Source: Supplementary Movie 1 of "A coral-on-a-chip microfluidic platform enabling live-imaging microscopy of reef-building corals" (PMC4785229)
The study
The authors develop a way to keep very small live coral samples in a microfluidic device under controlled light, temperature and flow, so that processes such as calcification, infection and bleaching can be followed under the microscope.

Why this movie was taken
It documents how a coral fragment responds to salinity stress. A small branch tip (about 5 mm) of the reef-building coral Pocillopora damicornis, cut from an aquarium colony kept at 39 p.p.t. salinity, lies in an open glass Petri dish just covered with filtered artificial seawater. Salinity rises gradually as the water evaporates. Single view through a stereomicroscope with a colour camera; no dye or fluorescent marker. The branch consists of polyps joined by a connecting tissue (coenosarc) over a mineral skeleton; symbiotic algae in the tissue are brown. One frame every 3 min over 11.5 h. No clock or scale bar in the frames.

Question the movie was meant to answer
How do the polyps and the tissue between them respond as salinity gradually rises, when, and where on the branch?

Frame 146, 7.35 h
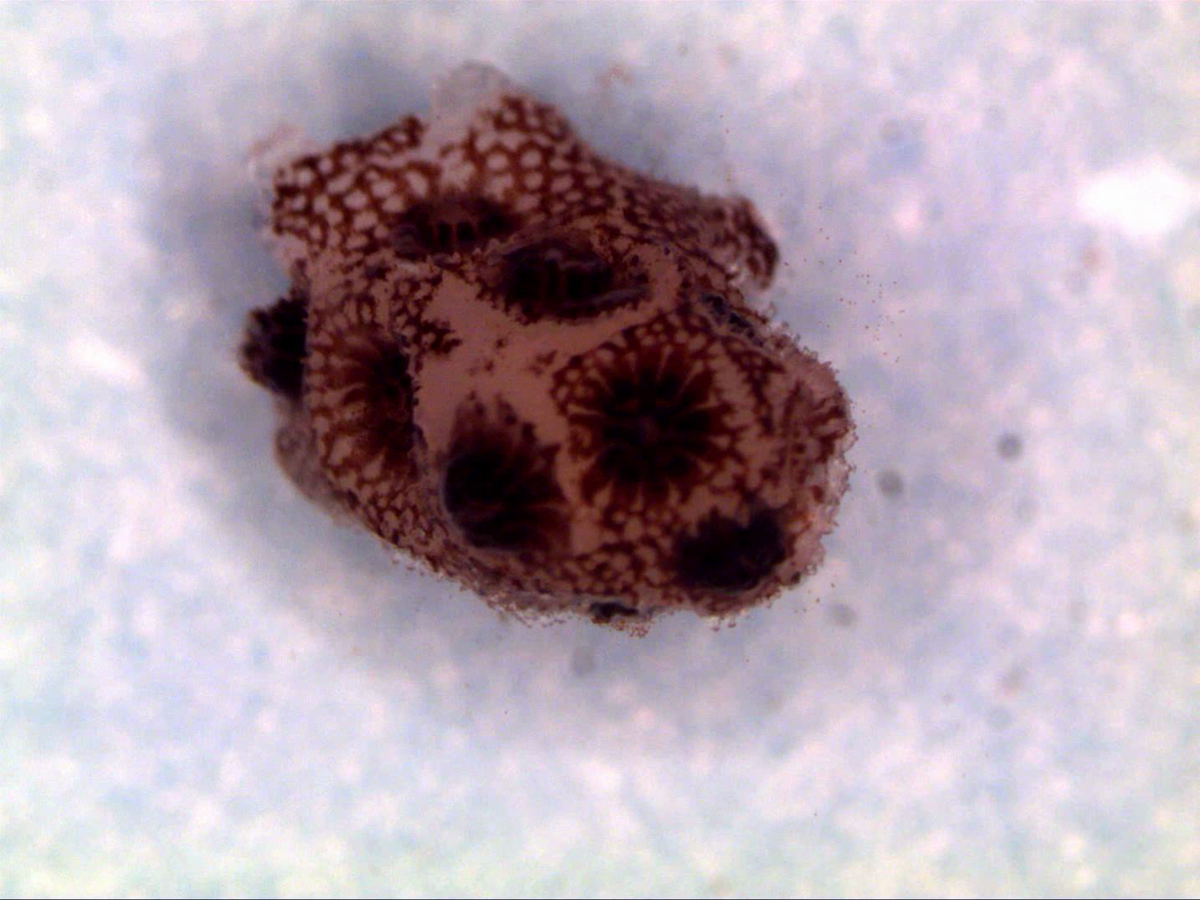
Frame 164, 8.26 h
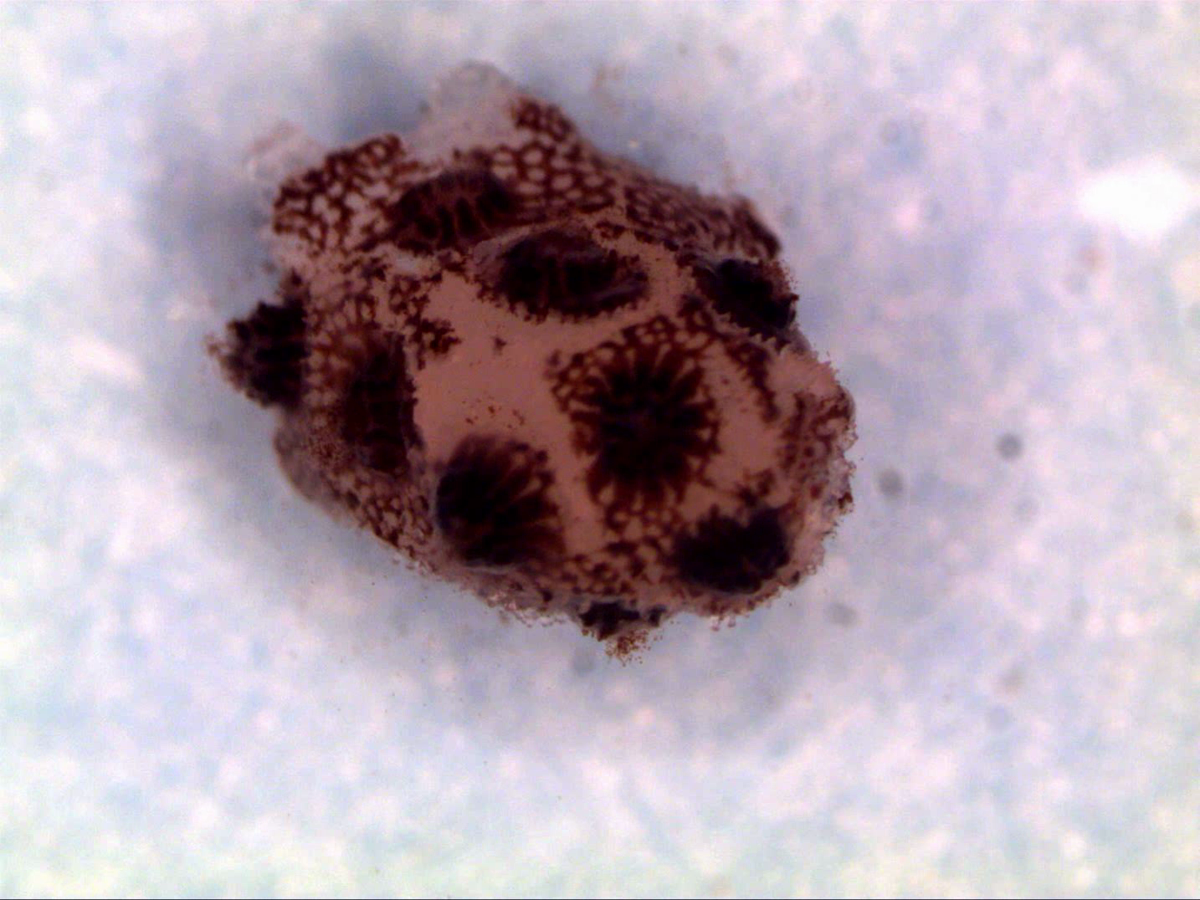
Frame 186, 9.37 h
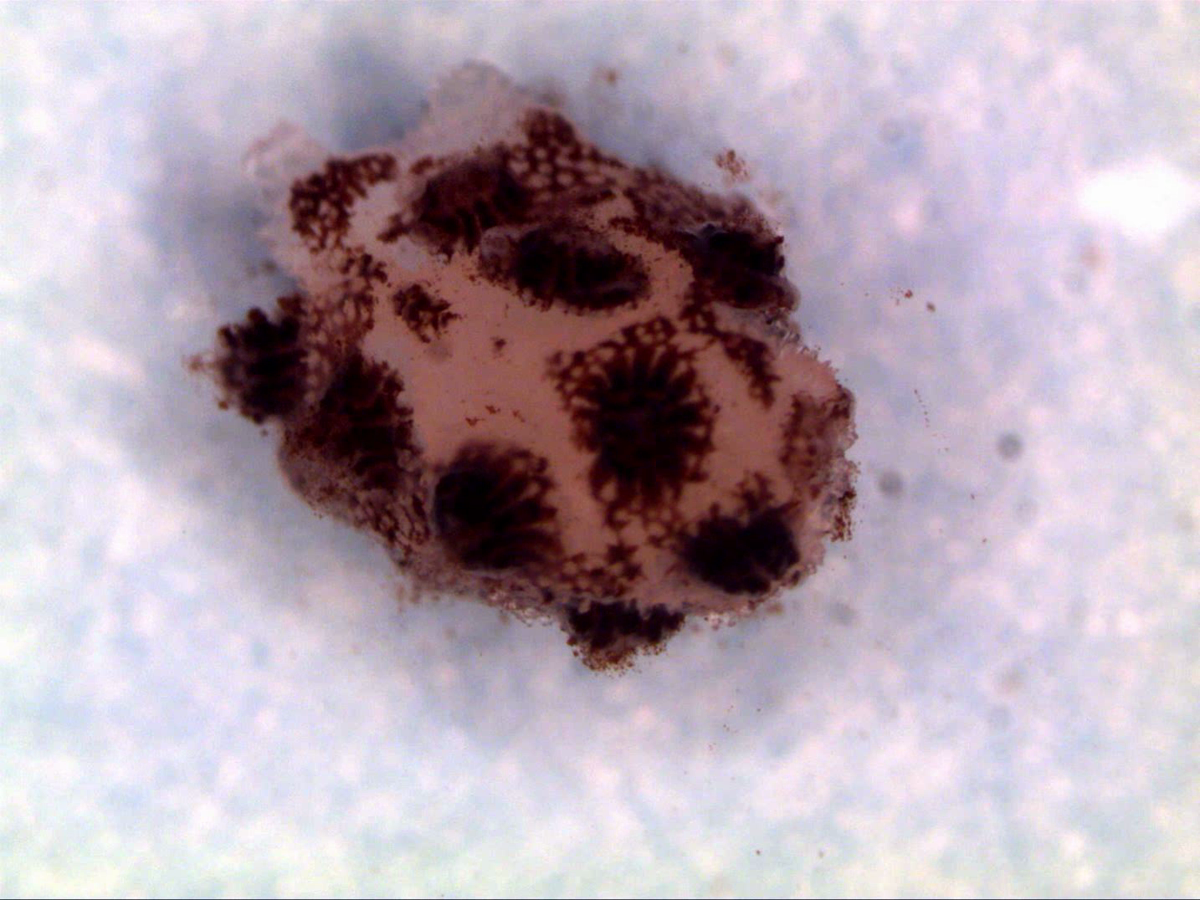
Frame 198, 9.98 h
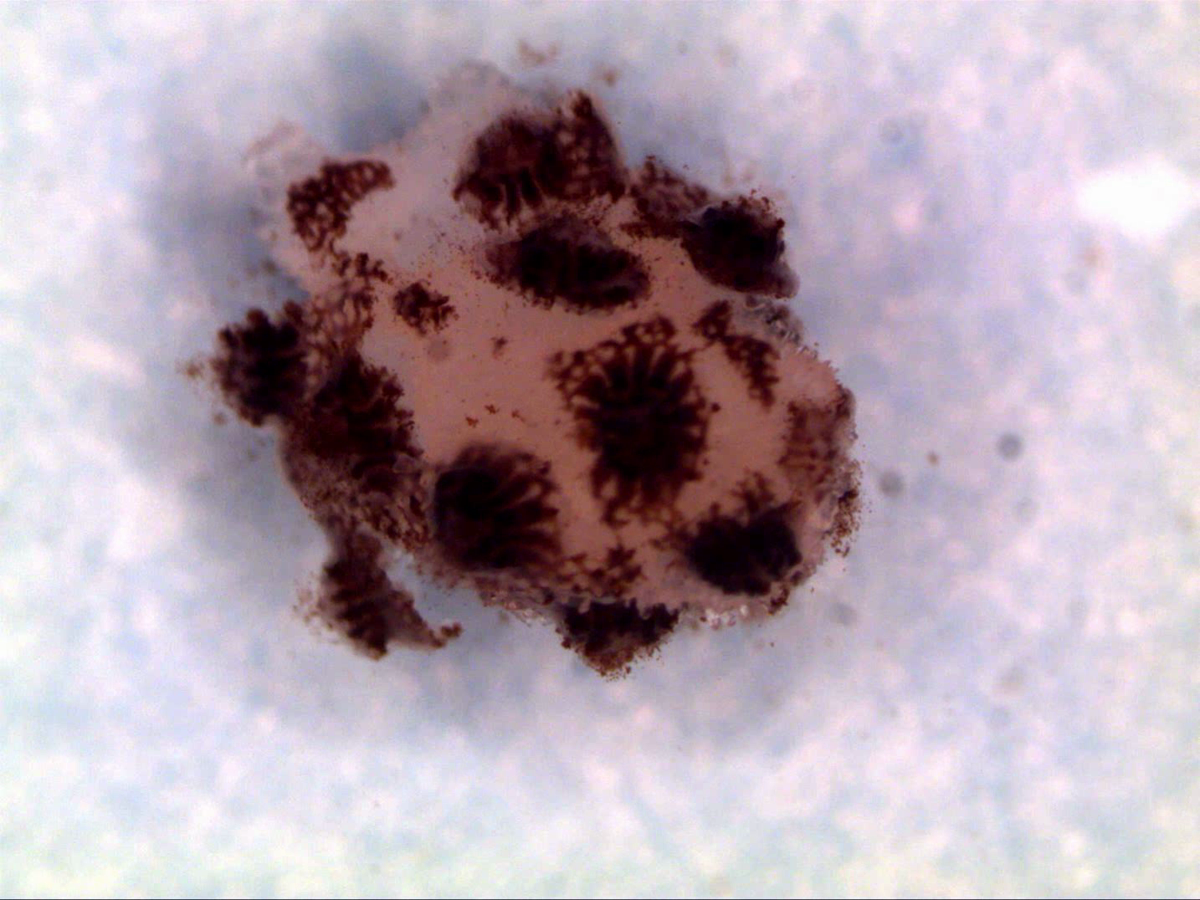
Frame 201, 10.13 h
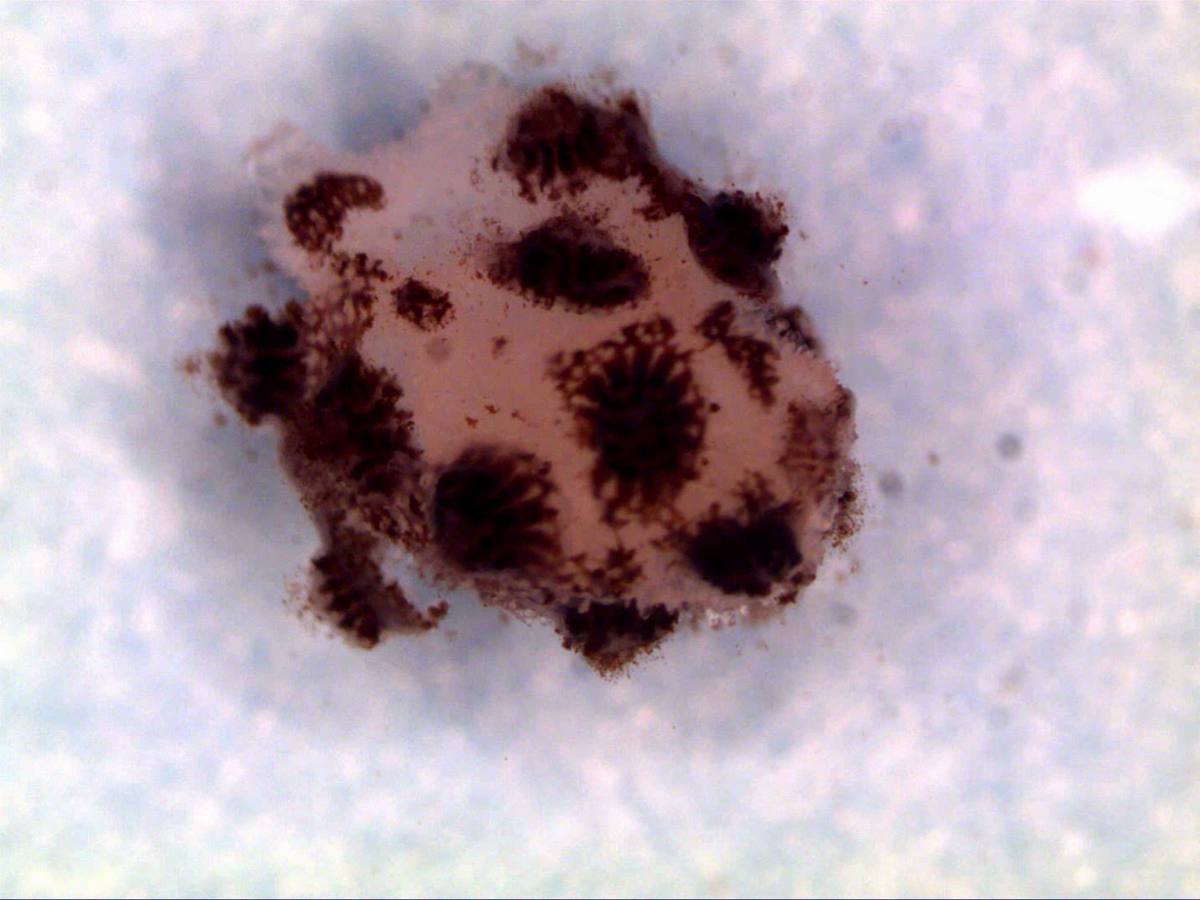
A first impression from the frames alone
Polyps isolated first stay seated, while those still joined to coenosarc are the ones that lift. Seen: the coenosarc clears earliest around the central polyps (6.9 to 8.3 h), yet they are still in place at 11.50 h. The uppermost and flank polyps, still bordered by mesh at 9.37 h, peel and leave together at 10.69 h. The hanging flap and ribbed disc also carry mesh fringes. Inference: early isolation may remove the lateral pull needed to peel a polyp from its cup, so coenosarc would act as a puller as well as a tether. This would reverse the simple order in which coenosarc dissolves and the polyp then drops off. Confounds: the lifting polyps are also at the margins or underside, where gravity and cup angle differ, and the mesh-bordered polyp on the side opposite the face-on one stays put.

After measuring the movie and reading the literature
Joined coral polyps peel off as a pair
As the water gets saltier, 2 edge polyps still joined by tissue slide and leave the skeleton as one piece, while 7 other followed polyps stay attached to the end; the movie cannot show that being cut off early keeps a polyp in place.

The test that would settle this, cutting the tissue around polyps at matched orientation, cannot be run on a movie, and with one departure no statistics are possible. The one mechanical test I could run, direction of motion, came out against pulling.

When salinity rises, this Pocillopora branch breaks its connecting tissue into patches and then begins to lose polyps. The first reader proposed that polyps isolated early stay seated, while those still joined are the ones that lift.

Part is in the pixels. Tissue clears first on the broad central face: the pigmented share of a ring around the face-on polyp falls from 0.98 at 5.9 h to 0.34 at 8.3 h. Of 9 polyps followed, 2 leave, in a single event: the uppermost slides about 134 px right and 64-77 px up, then goes with the right flank polyp as one bridged piece within 3 min. The background is unchanged, so a knock is unlikely. The other 7 remain.

The comparison behind the idea fails. At all six thresholds the face-on polyp is still bridged to its lower-right neighbour after the uppermost begins to creep; at three of six the bridge outlasts the pair's departure. The upper-middle polyp separates only at frames 200-203, in mid-slide, and then stays. Only the oblique polyp may be an early isolate, and only at strict thresholds. Contact at 8.3 h does not divide leavers (0.53, 0.45) from stayers (0.48, 0.46; others 0.27-0.34). The ribbed disc and hanging flap come from hidden sides and cannot be scored.

Is coenosarc a puller? The uppermost polyp speeds up as tissue on its left disappears, and a loose patch rounds up by itself. But it heads 50-70 degrees away from the remaining mesh and partner, slows once after the gap has emptied, and its partner does not approach. Release of a tether, with sliding over the crest, fits at least as well. Position is not a clean predictor either: two protruding margin polyps remain, and two others near edges stay seated. Only 0.8 h follows the departure, so 'stays' means 'not yet left'.

The paper describes stretching, severing and separation, and Fig. 2b already shows the joined pair leaving. Release in patches or sheets is known, as are isolated polyps that remain attached after infection. What is left as new is per-polyp timing on one branch. No other movie opened shows bail-out. Cause remains untested.

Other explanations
1. Coenosarc as puller. FOR: T creeps at about 0.4-1.2 px/frame while pigment to its left falls from 0.80 to 0.32 (frames 160-186), then moves at 5.0 when it empties to 0.08 (186-190); a detached patch with no obvious polyp rounds up, convex area 6226 to 4094 px. AGAINST: T moves 30-50 degrees above horizontal at 186-201, while the rest of the mesh lies 4-19 degrees below and R 14-30 degrees below, roughly 50-70 degrees off (2-D projection; the mesh mask may include some of M's top edge). Speed drops to 2.5 at 190-195 with the gap already empty, and peaks at 16 only at 198-201. T also moved 7 px up at 150-160 before the gap thinned. R does not approach T. M and L had similar contact and stayed. Pulling of T: about 25%. Early isolation delaying release in general: about 10%.
2. Tether: tissue held T back, and loss of its left side and of M freed it. FOR: faster motion after each loss. AGAINST: peak speed begins at or before the M link breaks. About 45%; compatible with the best explanation and with slope.
3. Slope or gravity: loosened T slides outward over the crest. FOR: outward direction; abrupt final step; pair rests beside the branch. AGAINST: surface height is not measured. About 45%, may act with 2.
4. Handling: Methods say stirring speeds release. AGAINST: no background change at 212; a small dish-wide change at 203-204 comes after the disc appears. About 5%.
5. Censoring: only 0.8 h is recorded after the first departure, so 'stays' means 'not yet left'. Certainly contributes.

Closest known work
NEAREST: PMC8258201 (review, opened in passages): polyps detach singly or as patches, citing Shapiro et al. 2016. Same: joint departure. Left as new: only the per-polyp timing on this one branch.
PMC4785229 (source, opened in passages): same branch and sequence; no per-polyp order.
PMC5580424 (opened in passages): late polyps of heat-stressed P. damicornis detach in sheets, attributed to failed withdrawal from coenosarc. Differs: stressor, no tracking.
PMC9723675 (opened in passages): in infected P. damicornis coenosarc stretches and tears; some isolated polyps stay attached while most bail out. Same: isolation does not ensure release. Differs: infection.
PMC10433994 (opened in passages): retraction and detachment salinities; no order.
PMC8466926 (opened in passages): transcriptome; nothing on order in the passages read.
PMC6462045 (opened in passages): infection lesions begin in coenosarc around the polyp; no release order in the passages read.
No paper found in 8 searches tests coenosarc traction.

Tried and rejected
- Isolation as predictor of seating: fails for F and M, threshold-dependent for O.
- Ring contact as predictor of lifting: overlapping values.
- Direction of T against remaining mesh: 50-70 degrees off, against pulling. It replaces my earlier estimate of 38 degrees.
- My earlier statement that the F-LR bridge outlasts the T/R exit: true at 3 of 6 thresholds only; narrowed.
- My earlier statement that position cleanly splits lifters from stayers: withdrawn (LR and L near edges; FL and B remain).
- Stage bump, drift or repeated frames for the 211-212 jump: rejected.
- Late 40-px 'drift' in the right background box is false, from the disc; the bottom box stays at 2.3 px.
- M centroid before frame 201 in a check includes T's tissue; not used. T/R tracks from 212 on discarded.

